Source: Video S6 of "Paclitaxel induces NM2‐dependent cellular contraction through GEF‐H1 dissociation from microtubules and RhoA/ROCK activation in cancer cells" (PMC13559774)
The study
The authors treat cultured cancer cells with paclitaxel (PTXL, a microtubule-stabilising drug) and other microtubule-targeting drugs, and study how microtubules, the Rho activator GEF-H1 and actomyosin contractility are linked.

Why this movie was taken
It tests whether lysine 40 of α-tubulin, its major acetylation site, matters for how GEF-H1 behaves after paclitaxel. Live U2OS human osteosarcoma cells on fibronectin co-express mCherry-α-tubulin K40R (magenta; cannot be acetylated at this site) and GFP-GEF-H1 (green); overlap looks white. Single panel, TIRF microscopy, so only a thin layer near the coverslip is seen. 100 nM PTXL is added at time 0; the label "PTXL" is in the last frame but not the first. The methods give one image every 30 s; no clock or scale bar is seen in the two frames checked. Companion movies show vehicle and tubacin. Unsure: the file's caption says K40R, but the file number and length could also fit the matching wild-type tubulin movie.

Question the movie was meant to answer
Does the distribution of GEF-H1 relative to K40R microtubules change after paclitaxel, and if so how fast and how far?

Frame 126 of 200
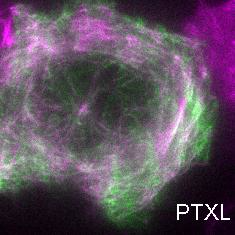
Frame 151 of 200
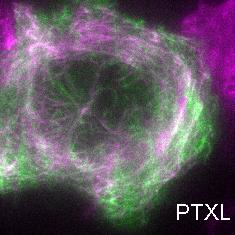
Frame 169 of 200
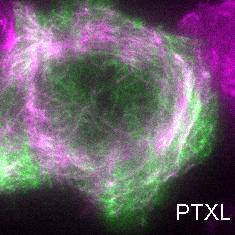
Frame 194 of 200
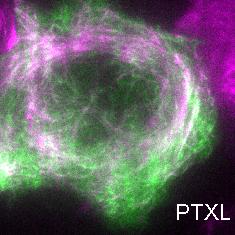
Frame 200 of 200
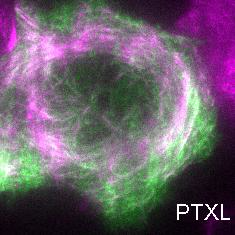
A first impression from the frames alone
Late minutes-scale swings alternate tubulin-rich and GEF-H1-rich states and may be Rho-linked pulses. In frames: tubulin in the arc is strong at frames 169-171, weaker at 177, strong at 188, weak at 194 and strong at 200. At 194 GEF-H1 is high near the lower corner, then recedes by 200. A rise in one channel with a fall in the other is hard to get from one height or focus change. Known: U2OS cells can show pulses of Rho activity and contraction that involve GEF-H1. Inference: paclitaxel may push the cortex toward a pulsatile state. Separate focus or illumination changes in the two channels remain a strong alternative.

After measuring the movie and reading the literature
Paclitaxel-treated cells show flashing GEF-H1 patches
In two movies of paclitaxel-treated cells, one with normal and one with acetylation-mutant tubulin, the Rho activator GEF-H1 lights up in brief patches at the cell base that the tubulin signal does not share; whether the patches carry active Rho was not tested.

The tests that would settle the proposed mechanism cannot be run on these files: no Rho sensor, myosin, ROCK inhibitor, bead control or replicate cells. The alternation itself came out against the first reader.

Tubulin in the arc does swing late in the movie (161, 141, 181, 160, 169 between frames 170 and 200). But the edge cells swing partly with it (r=0.73 and 0.58, together R2=0.57), and image sharpness drops as tubulin rises. This suggests a large shared optical part, though the left strip may contain some of the main cell and the right neighbour swings less. The channels are not in antiphase: r is +0.17 in the arc, and 81% of pixels are positive.

What remains is a GEF-H1 signal. Patches above 12% number 0 in frames 5-50, then 25: 3, 6 and 16 in successive 50-frame blocks, after one at the start of the movie. They last 2-9 frames. In 22 of 25, mean tubulin changes by no more than 5% inside them. The same detector also finds 12 tubulin events in the last 50 frames, so event number alone does not separate the channels; area does, 1.7-4.7% against at most 0.39%.

Patches appear in 2 of 5 companion movies. With wild-type tubulin, paclitaxel takes their area from 3-5% to 16% and vinblastine from 2% to 14-18%. DMSO wild type shows only motion common to both channels, DMSO K40R a trace of up to 0.2%, tubacin K40R up to 0.53% after frame 61. In the wild-type paclitaxel cell GEF-H1 peaks of +31.5% meet a tubulin change of -1.1%. Against this reading, that cell pulsed before drug, and VBL shows a weak inverse GEF-H1/tubulin correlation (about -0.3), so a reciprocal relation is not excluded elsewhere.

The best explanation is the known excitable Rho network: in U2OS, nocodazole frees GEF-H1 and gives Rho pulses, and active Rho recruits GEF-H1 (PMC7710677). What is left as new is patches under a drug that keeps microtubules, seen in 2 of 2 paclitaxel movies. That paclitaxel caused them, that Rho is active in them, and that K40R slows them are inferences. K40R is one cell against one, and PMC13751295 reports taxane release independent of tubulin modifications.

The source text describes release and diffusion, and a word search found no pulses. No figure or supplement was available to view, and the 2017 pulse paper was not opened.

Verdict: alternation unsupported; paclitaxel-associated GEF-H1 patches are a probable new case of a known kind.

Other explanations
1) Focus, height or illumination. Tubulin swings: likely a large part (about 60%), from shared neighbour swings and sharpness; part remains unexplained. GEF-H1 patches: about 10%; they are local and tubulin changes little, but GEF-H1 sharpness also dips at 194-196, which a diffuse patch or defocus could both give.
2) Green-only TIRF azimuth or depth drift (set per channel): about 5%; small moving patches do not fit a field-wide gradient. No bead control.
3) Reciprocal tubulin/GEF-H1 states: about 10%. Against: r in this movie and different periods. For: weak inverse r in PTXL wild type (-0.01 to -0.14 after frame 30) and clearer in VBL (-0.19 to -0.39 after frame 45); frame-median subtraction was applied, and VBL tubulin is depolymerised.
4) Spontaneous pulsing unrelated to drug: about 20%; weak pulses precede PTXL in wild type and a trace appears late in DMSO K40R.
5) Better detection as GFP brightens: about 5-10%; not tested by noise matching.

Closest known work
NEAREST OPENED: PMC7710677 (keyword passages): U2OS, TIRF; nocodazole or GEF-H1 C53R gives Rho and myosin pulses, and active Rho recruits GEF-H1. Same cells and network; differs in using a depolymeriser, and searches for taxol and paclitaxel returned nothing. LEFT AS NEW: GEF-H1 patches in paclitaxel, where microtubules persist; 2 movies.
PMC13751295 (keyword passages): taxanes release GEF-H1 and activate RhoA; abstract says release is independent of tubulin modifications, which speaks against a K40 acetylation requirement. No pulses or waves in passages returned; its videos were not seen.
PMC13646499 (keyword passages): ROCK1 recruited to GEF-H1 C53R-driven pulses.
PMC11966648 (keyword passages): theory of travelling fronts in this network.
Graessl et al. 2017: not opened; the id tried was not in the collection, so taxane data there cannot be excluded.

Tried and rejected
Antiphase between channels in this movie: not supported. Tubulin swing as purely local: not supported. Duplicate frames or saturation as cause: rejected. My first draft said tubulin showed far fewer events and that sharpness did not track the swings: both withdrawn, since late event counts are 12 vs 16 and sharpness falls as arc tubulin rises. Tubacin-K40R analysis first failed with an empty mask and was repeated; its frames 22-26 carry a pre-drug illumination fault. A single clean period: not supported, weak autocorrelation. Onset at 160: too late, clear patches by frames 102-145. No speeds in micrometres: no scale bar. Minutes are uncertain: Methods give 30 s per frame, but movie lengths do not match the stated imaging times. Not run: bead control, noise-matched detection, replicate cells.

